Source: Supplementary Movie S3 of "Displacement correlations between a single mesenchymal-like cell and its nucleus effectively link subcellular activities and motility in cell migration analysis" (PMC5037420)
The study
The authors film single mesenchymal-like cells on fibronectin-coated glass-bottom dishes, follow the centroid of the cell and the centroid of its nucleus, and compare the two displacements at each time step, to test whether this can be used to classify what a migrating cell is doing.

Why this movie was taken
It is one of four one-hour movies (S1-S4), each chosen as an example of a different migration mode in the authors' scheme. It shows a single NIH 3T3 mouse fibroblast with no drug treatment described. The cell was transfected with a red fluorescent protein plasmid, used to outline the cell body; the nucleus is stained with the live dye Hoechst 33342. The two are overlaid in one panel, in magenta to white tones; the colour assignment is not stated. Widefield fluorescence, 20x objective, one image cycle per minute for one hour. The file has 211 frames, more than the number of time points, so one frame is not one minute. No printed clock or scale bar.

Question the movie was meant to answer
How do the cell's outline and its nucleus each change shape and position over the hour, and how do their movements relate to each other?

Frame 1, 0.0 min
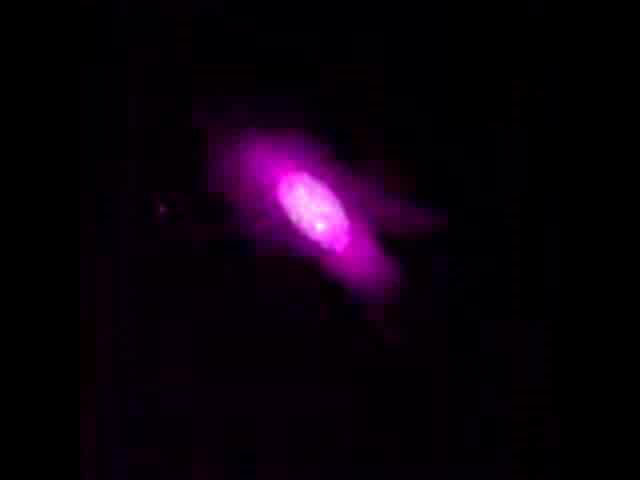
This fibroblast crawls by coordinating a thin, actin-driven front, integrin adhesions to fibronectin, and actomyosin that contracts the body and pulls in the rear. In fibroblasts generally, the nucleus is a large, stiff cargo coupled to actin, microtubules and intermediate filaments through LINC complexes in its envelope, so it can be pulled, pushed or held back. The cell centroid shifts whenever the edge extends or retracts, whereas the nuclear centroid shifts only when force reaches the nucleus; comparing the two asks whether protrusion, body translocation and retraction happen together or in turn.

The cell starts spread and polarised in shape. Its cytoplasm, filled with RFP, broadens into a dim sheet at one end and narrows to a blunter, brighter process at the other, with a faint arm reaching out from one flank. Because widefield RFP signal scales with thickness, the dim regions are probably flat lamella, and the true edge may lie beyond what is visible. The Hoechst-stained nucleus is a smooth oval aligned with the cell's long axis, as expected if the cytoskeleton confines it laterally; its brightest spot is probably a chromocentre, AT-rich heterochromatin typical of mouse nuclei. The broad end is the likelier front, but one frame cannot establish direction.

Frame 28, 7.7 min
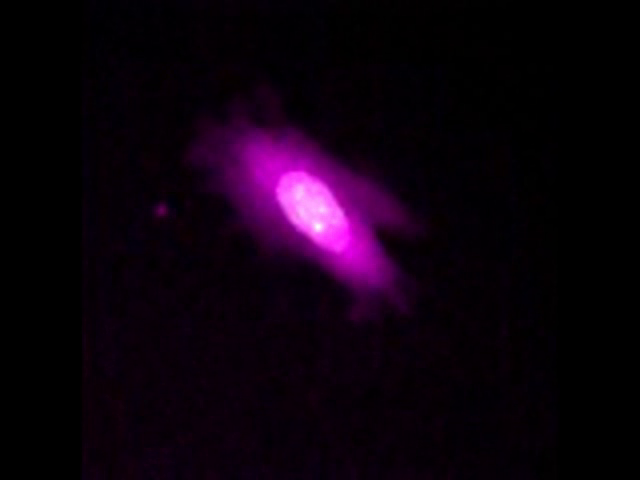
The fibroblast is remodelling its edges while its nucleus stays put. The broad end pushes out faint, separate lobes, most clearly after about 4 min, probably where Arp2/3-driven actin assembly outpaces retrograde flow and new integrin adhesions hold the membrane forward. The flank arm does the opposite: its tip draws back slowly at first, then faster after about 5 min, and its outline straightens toward the body, as expected if adhesions release under actomyosin tension. The narrow end, which first trails only a fine thread, now carries two short, dim prongs. Those suggest that this end is also probing the substrate, so it is not simply a retracting tail and the cell's polarity is still unsettled. I judge the edges from 1 min on, because compression blurs the first frame.

The nucleus and its bright chromocentre barely move or turn. Forces on it probably balance between the two ends, or its perinuclear anchorage resists them, so shape change currently precedes any nuclear transport.

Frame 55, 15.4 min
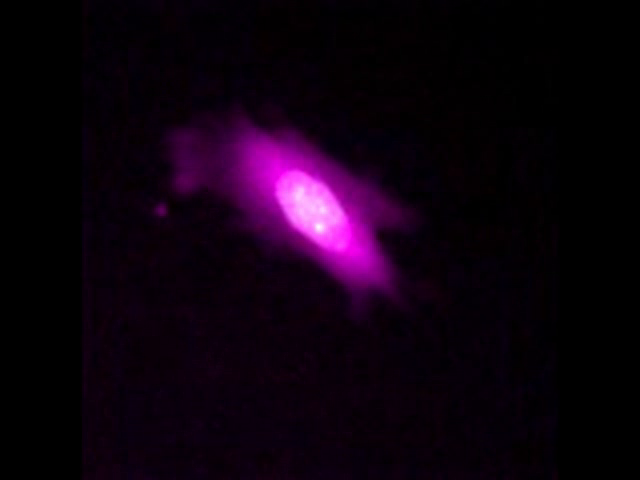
The fibroblast is concentrating its protrusion into one lobe. One side lobe of the broad end advances by a little under a quarter of a nuclear length, mostly before about 10.5 min, then nearly stops. Its outer part becomes brighter than the sheet behind it, so RFP-filled cytoplasm is probably thickening there, through ruffling or a swollen edge over new adhesions. Meanwhile, the neighbouring lobe near the cell's long axis fades and shortens, and the adjacent flank hollows inward. Competition for actin, Rac activity or membrane could explain this trade-off, though the movie does not report them.

At the narrow end, the two prongs thin and draw in slightly, making a rear identity more likely. The flank arm dims but its tip largely holds, so its earlier withdrawal has stalled, perhaps at a surviving adhesion.

The nucleus still neither translates nor turns appreciably: the lobe's traction has not moved this cargo, and the cell's outline is shifting without it.

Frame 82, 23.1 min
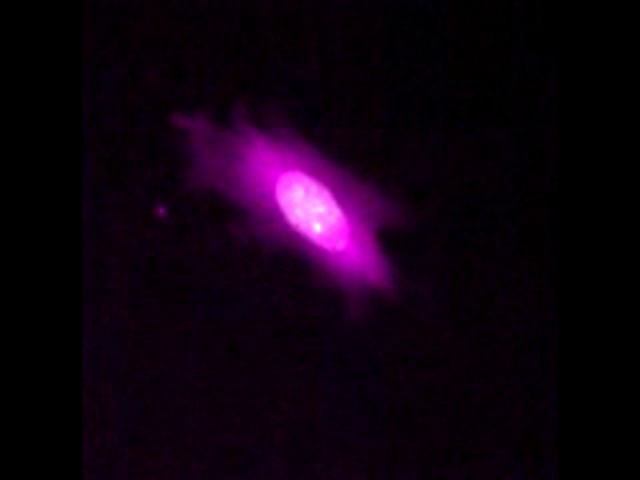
The fibroblast is failing to hold its newest protrusion. The lobe's advance had stalled, and now its bright outer rim fades. The corner nearest the hollowed flank draws back by roughly a fifth of a nuclear length, mostly after 18 min. Cytoplasm gathers at the opposite corner into a compact bright knot by about 20.6 min; a thin finger then projects from it and dims by 23 min. Retrograde flow and contraction probably now outrun actin assembly where adhesions did not mature, with the knot a ruffle or folded lamella. The finger could be a new filopodium-like extension or a strand left attached as its surroundings withdrew. This weakens my earlier suggestion that firm new adhesions lay beneath the bright rim.

From about 22.5 min a small, dim bump rises on the hollowed flank beside the nucleus, so protrusion is restarting there as the lobe fails. The flank arm shortens slightly and the finer prong at the narrow end fades, while the other persists. The nucleus shifts only 1–2% of its length and keeps its orientation. Withdrawal, like protrusion, is therefore reshaping the outline without carrying the nucleus, so this cell is still probing, not translocating.

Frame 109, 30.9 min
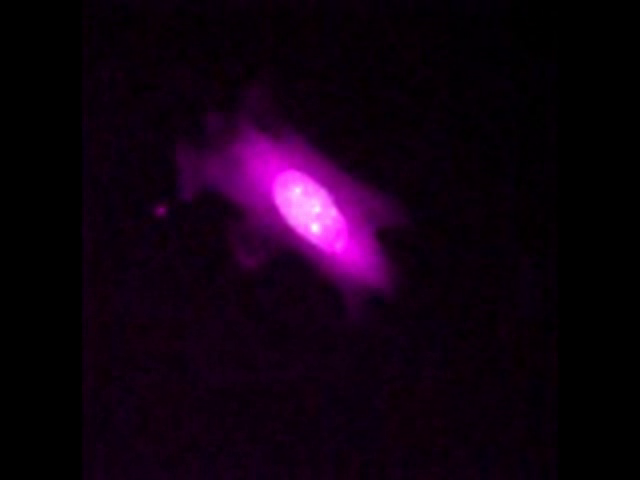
The fibroblast is splitting its protrusive activity among several fronts. The finger withdraws by about 24.6 min, which favours a residual strand or short-lived probe over a stable extension. The old lobe swings its outer corner toward the hollowed flank by 26.9 min, then narrows as the notch behind it deepens, probably where actomyosin contracts between surviving adhesions.

The small bump on that flank beside the nucleus grows gradually into a lobe, reaching roughly a quarter of a nuclear length beyond the original flank by 30 min and ending in a brighter, curved rim, perhaps a ruffle. Another faint lobe rises near the long axis, mostly by 28 min, where an earlier one had faded. Local actin assembly therefore seems to have restarted at several sites, without one front dominating.

The opposite flank arm and the narrow end's remaining prong largely hold. The nucleus begins a very slow drift, 2–3% of its length, toward the side between the broad end and the new flank lobe, and keeps its orientation; additional chromocentres look sharper, perhaps through a small focus change or a tilt of the nucleus. Opposing tractions could partly cancel at the nucleus.

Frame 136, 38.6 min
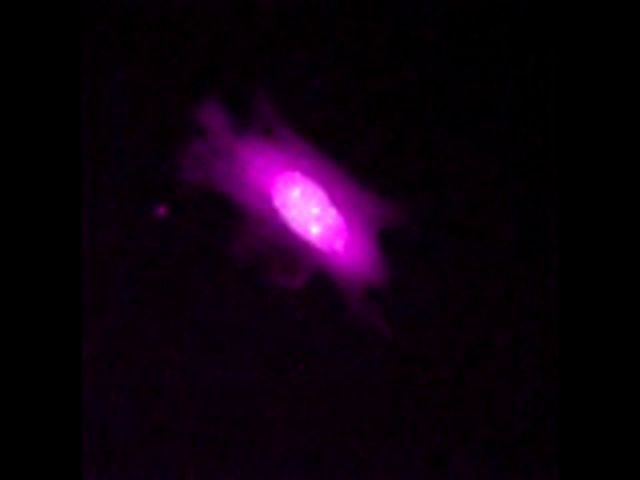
The fibroblast keeps relocating its protrusions while its nucleus almost stays in place. At the broad end, the old lobe loses its sharp outer corners and draws in, mostly by about 33 min. Cytoplasm meanwhile fills a swelling between it and the lobe near the long axis. This swelling advances until about 36 min, then narrows into a finger, perhaps as a ruffle or bleb collapses and leaves an attached stalk.

The recent flank lobe beside the nucleus fades by about 35 min. As it does, a faint bump appears farther toward the narrow end, and from 37 min it carries a bright rim, probably where actin assembly restarts rather than where the old rim travelled. The remaining narrow-end prong swings outward and lengthens into a thin point by roughly a third of a nuclear length. This weakens my reading of that end as a simple rear, although the blunt body beside the prong has begun to recede, by about a tenth of a nuclear length since 33 min.

The nucleus keeps its orientation and moves only 1–2% of its length, barely above measurement noise; most of this comes after 35 min, toward the flank with the new bump. Protrusions at both ends and one flank could balance its load, or these young protrusions may transmit little force to it.

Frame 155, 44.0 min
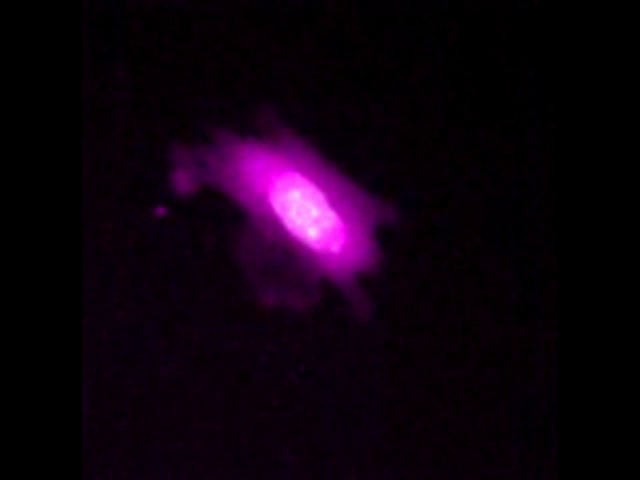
The fibroblast is building a broader side protrusion while its finger and narrow end withdraw. The newest flank lobe expands steadily from a small rimmed arc into a wide, rounded sheet, its edge advancing about a quarter of a nuclear length. Its dim interior suggests thin lamella spreading behind a ruffled edge, probably through branched-actin assembly; minutes-long growth makes a bleb unlikely.

At the broad end, the finger collapses by about 40 min, supporting a transient stalk. The old lobe reaches outward until about 41 min, then gathers cytoplasm into a knot at its corner as the notch beside it deepens, so ruffling or local contraction probably follows its advance. The narrow-end prong loses its thin tip between 41 and 42 min and becomes blunter, while the body beside it recedes by another tenth of a nuclear length and its RFP signal dims as cytoplasm leaves it, again favouring a rear identity.

The nucleus keeps its orientation and moves about 3% of its length, now straight toward the growing sheet, with its chromocentres moving along. This is small but fits a weak pull from the sheet, or a weaker hold from the receding end. A shallow dent also appears in the nuclear outline on the side facing the flank arm from about 40 min.

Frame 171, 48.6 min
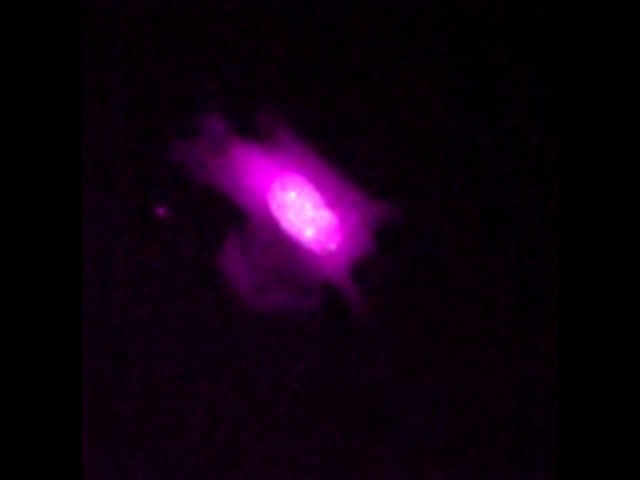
The fibroblast is still widening its side sheet, but now in one direction. The edge facing the broad end advances by roughly a fifth of a nuclear length, while the outermost edge barely moves. From about 47 min a brighter band builds along the advancing side and by 48.6 min curves around much of the rim, probably a ruffle or thickened edge where actin assembly continues and the membrane lifts.

The old lobe loses its corner knot by about 46 min and tapers, supporting a transient ruffle or local contraction. A short new lobe then rises beside it toward the long axis, clearest at 48.6 min. At the narrow end, the body recedes further and the prong thins into a curved strand whose tip largely holds, resembling a retraction fibre still tethered by adhesion.

The RFP signal brightens beside the nucleus toward the broad end and falls by more than a tenth on the narrow-end side, so cytoplasm is probably shifting forward as the rear contracts and empties. The nucleus drifts about 3% of its length, toward the side between the broad end and the sheet, without clear rotation. This continues the previous step and could be early pulling, but remains far smaller than the edge movement.

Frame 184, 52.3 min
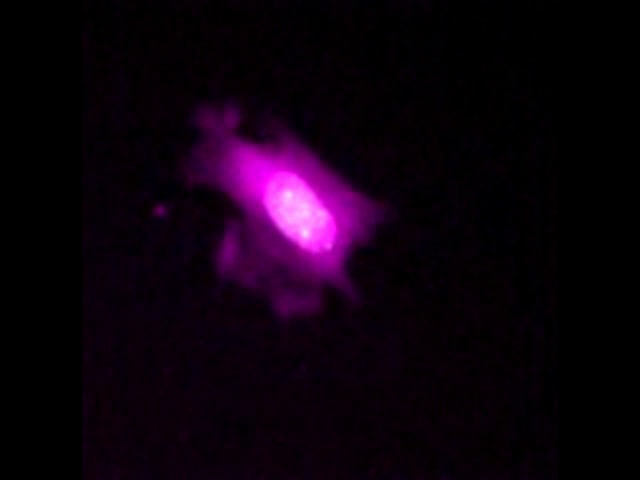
The fibroblast is breaking up its side sheet just after widening it, while a neighbouring protrusion at the broad end takes over. The sheet's smooth rim splits from about 51 min: RFP-filled cytoplasm condenses into a compact streak on the edge facing the broad end, and a stubby lobe pushes slightly outward at the outermost edge. The corner between them draws back by roughly a fifth of a nuclear length. Probably actin assembly or adhesion persists at those two places while the intervening edge is pulled in; the streak may be a folded ruffle.

At the broad end, the young lobe lengthens and forks into two knobs by 52.3 min, while the old lobe's outer tip withdraws. The narrow-end strand shortens and the body beside it recedes, consistent with rear retraction.

The nucleus now moves about twice as fast as before, 4–5% of its length in under 4 min relative to a stationary spot outside the cell, toward the side between the broad end and the sheet. It is therefore being transported, and fastest while the narrow end has withdrawn and the sheet is being pulled in. Loss of rear hold and contraction of the sheet could both contribute, and this movie cannot separate them.

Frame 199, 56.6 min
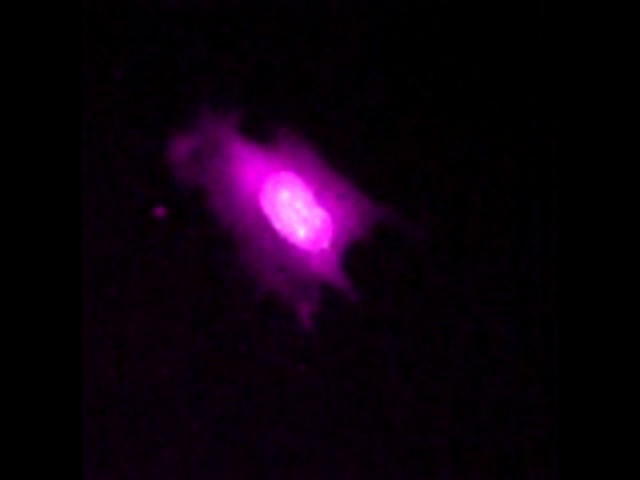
The fibroblast is dismantling its side sheet and renewing protrusion at the broad end. The sheet's bright streak moves inward and dissolves by about 54 min, supporting a folded ruffle. Its corner withdraws by roughly a quarter of a nuclear length as dim cytoplasm fills the neighbouring notch, smoothing the flank. The outermost lobe narrows to a pointed tip by 56 min, probably because one adhesion still holds it.

At the broad end, the forked knobs merge into a dim sheet while the old lobe's side advances about a fifth of a nuclear length and gains a curved, brighter rim by 56 min. The fork's takeover was therefore brief. A faint thread now trails beyond the flank arm, perhaps a retraction fibre.

The nucleus drifts another 3–5% of its length, more slowly than before, its path turning toward the broad end as the sheet fails and protrusion returns there. Its shallow dent on the side facing the flank arm deepens again after about 53 min and the oval becomes slightly rounder, possibly as cytoskeletal tension along the shortened cell relaxes and pressure on that side persists, though a slight tilt could look similar. Force is probably reaching the nucleus.

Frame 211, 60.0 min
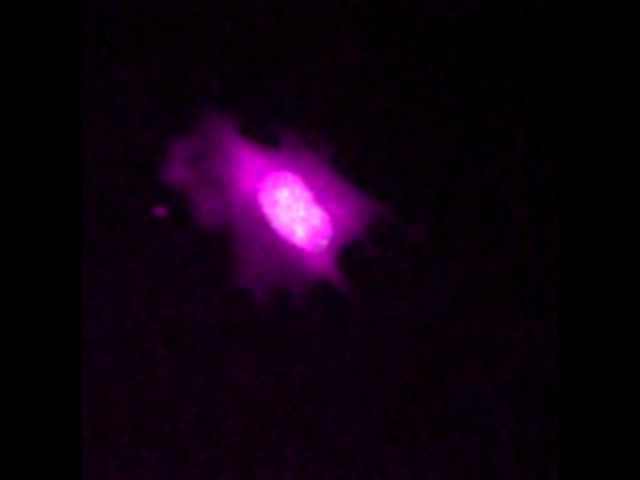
The fibroblast releases its last hold on the side sheet and protrudes again closer to the broad end. The sheet's pointed tip thins to a strand and withdraws by roughly a quarter of a nuclear length, mostly between about 57.7 and 58.9 min. This fits a final adhesion letting go under tension, and small spikes remain along the shortened edge. From about 58 min a dim, rounded lobe fills out from the flank toward the broad end, probably new branched-actin lamella, with a notch separating it from the sheet's remains. The old lobe's bright rim meanwhile fades and broadens. The narrow end shortens slightly, and the thread beyond the flank arm persists.

The nucleus slows to about 1% of its length, and its dent persists at much the same depth. Its transport has paused even though the sheet's last tip has just let go, so that tip was probably not what moved it. Across the hour, though, its small steps add up to nearly a fifth of its own length, about three quarters of it since 38.6 min, while the centroid of the outline, counting the faint lamella, moves roughly twice as far in the same direction. The nucleus thus follows the cell late and only partly, consistent with weak net force transfer or opposing tractions, which this movie cannot distinguish.

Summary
This fibroblast keeps testing its substrate with short-lived protrusions, probably driven by branched actin, while contraction, probably by actomyosin, withdraws those that fail. Such transient protrusion with retraction of a narrow trailing edge is typical of fibroblasts [PMC10881163]. Until about 37 min, the broad end raises a lobe (8–10 min), loses its corner (18–23 min) and raises a swelling that collapses to a finger (31–38 min); a flank lobe appears and fades between about 23 and 35 min. The nucleus is still until about 18 min and then creeps by about 5% of its length. From 37 min a rimmed flank lobe widens into a sheet, then breaks up from 51 min and loses its last tip near 58 min. The narrow end recedes by roughly 40% of a nuclear length from about 33 min on, more than half of it between 38.6 and 52.3 min, and loses about half its RFP signal, so a spindle-like cell becomes roughly triangular. Over the hour the nucleus moves nearly a fifth of its length against a stationary spot, about three quarters of it after 38.6 min. That is slow but directional transport, fastest at about 49–54 min and almost stopped by 60 min.

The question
The movie answers this largely. The outline changes repeatedly, with individual edges moving a quarter of a nuclear length or more. The nucleus turns by only a few degrees, becomes slightly rounder after about 33 min and gains a shallow dent. In the first 18 min the centroid of the outline shifts by nearly a fifth of a nuclear length toward the new lobe while the nucleus stays still; between 18 and 34 min the nucleus creeps while the outline's centroid shows little net shift. From 38.6 min both move the same way, the nucleus about 15% of its length and the outline about a quarter. The nucleus heads first straight toward the growing sheet (35–44 min), then between sheet and broad end, and last more toward the broad end as the sheet fails. Nuclear movement is therefore smaller and later than that of the outline but follows its direction. The early outline shift comes from faint lamella, so it depends on where the edge is drawn, and one cell cannot validate the classification.

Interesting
1. Narrow-end retraction begins about 33 min, before the nucleus speeds up, and the nucleus is fastest at 49–54 min, when the rear has largely withdrawn and the sheet is collapsing. Loss of rear adhesion may have unbalanced the pull on the nucleus, or the contracting sheet may have pulled it. The timing is moderately certain, the cause uncertain. Laser-severing the narrow end, with and without LINC disruption, would test it.

2. The flank sheet breaks up unevenly, leaving a tip that narrows and then releases (51–59 min). Adhesions may have matured at only a few sites. I am confident of the sequence, not of the adhesions. Paxillin-GFP imaged by TIRF with an actin marker would show whether adhesions predict which edges survive.

3. The nuclear dent appears at about 40 min and deepens after 53 min, and the chromocentres lose contrast from about 41 min while the stationary spot outside the cell stays as sharp. A tilt or deformation of the nucleus is therefore somewhat likelier than focus drift, though a 20x objective is a weak test. Actomyosin pressure is one possible cause; vimentin bundles also lie along grooves in 3T3 nuclei [PMC7590159]. Confidence is low. Confocal stacks with lamin, actin and vimentin markers would separate these, and myosin inhibition would test for pressure.

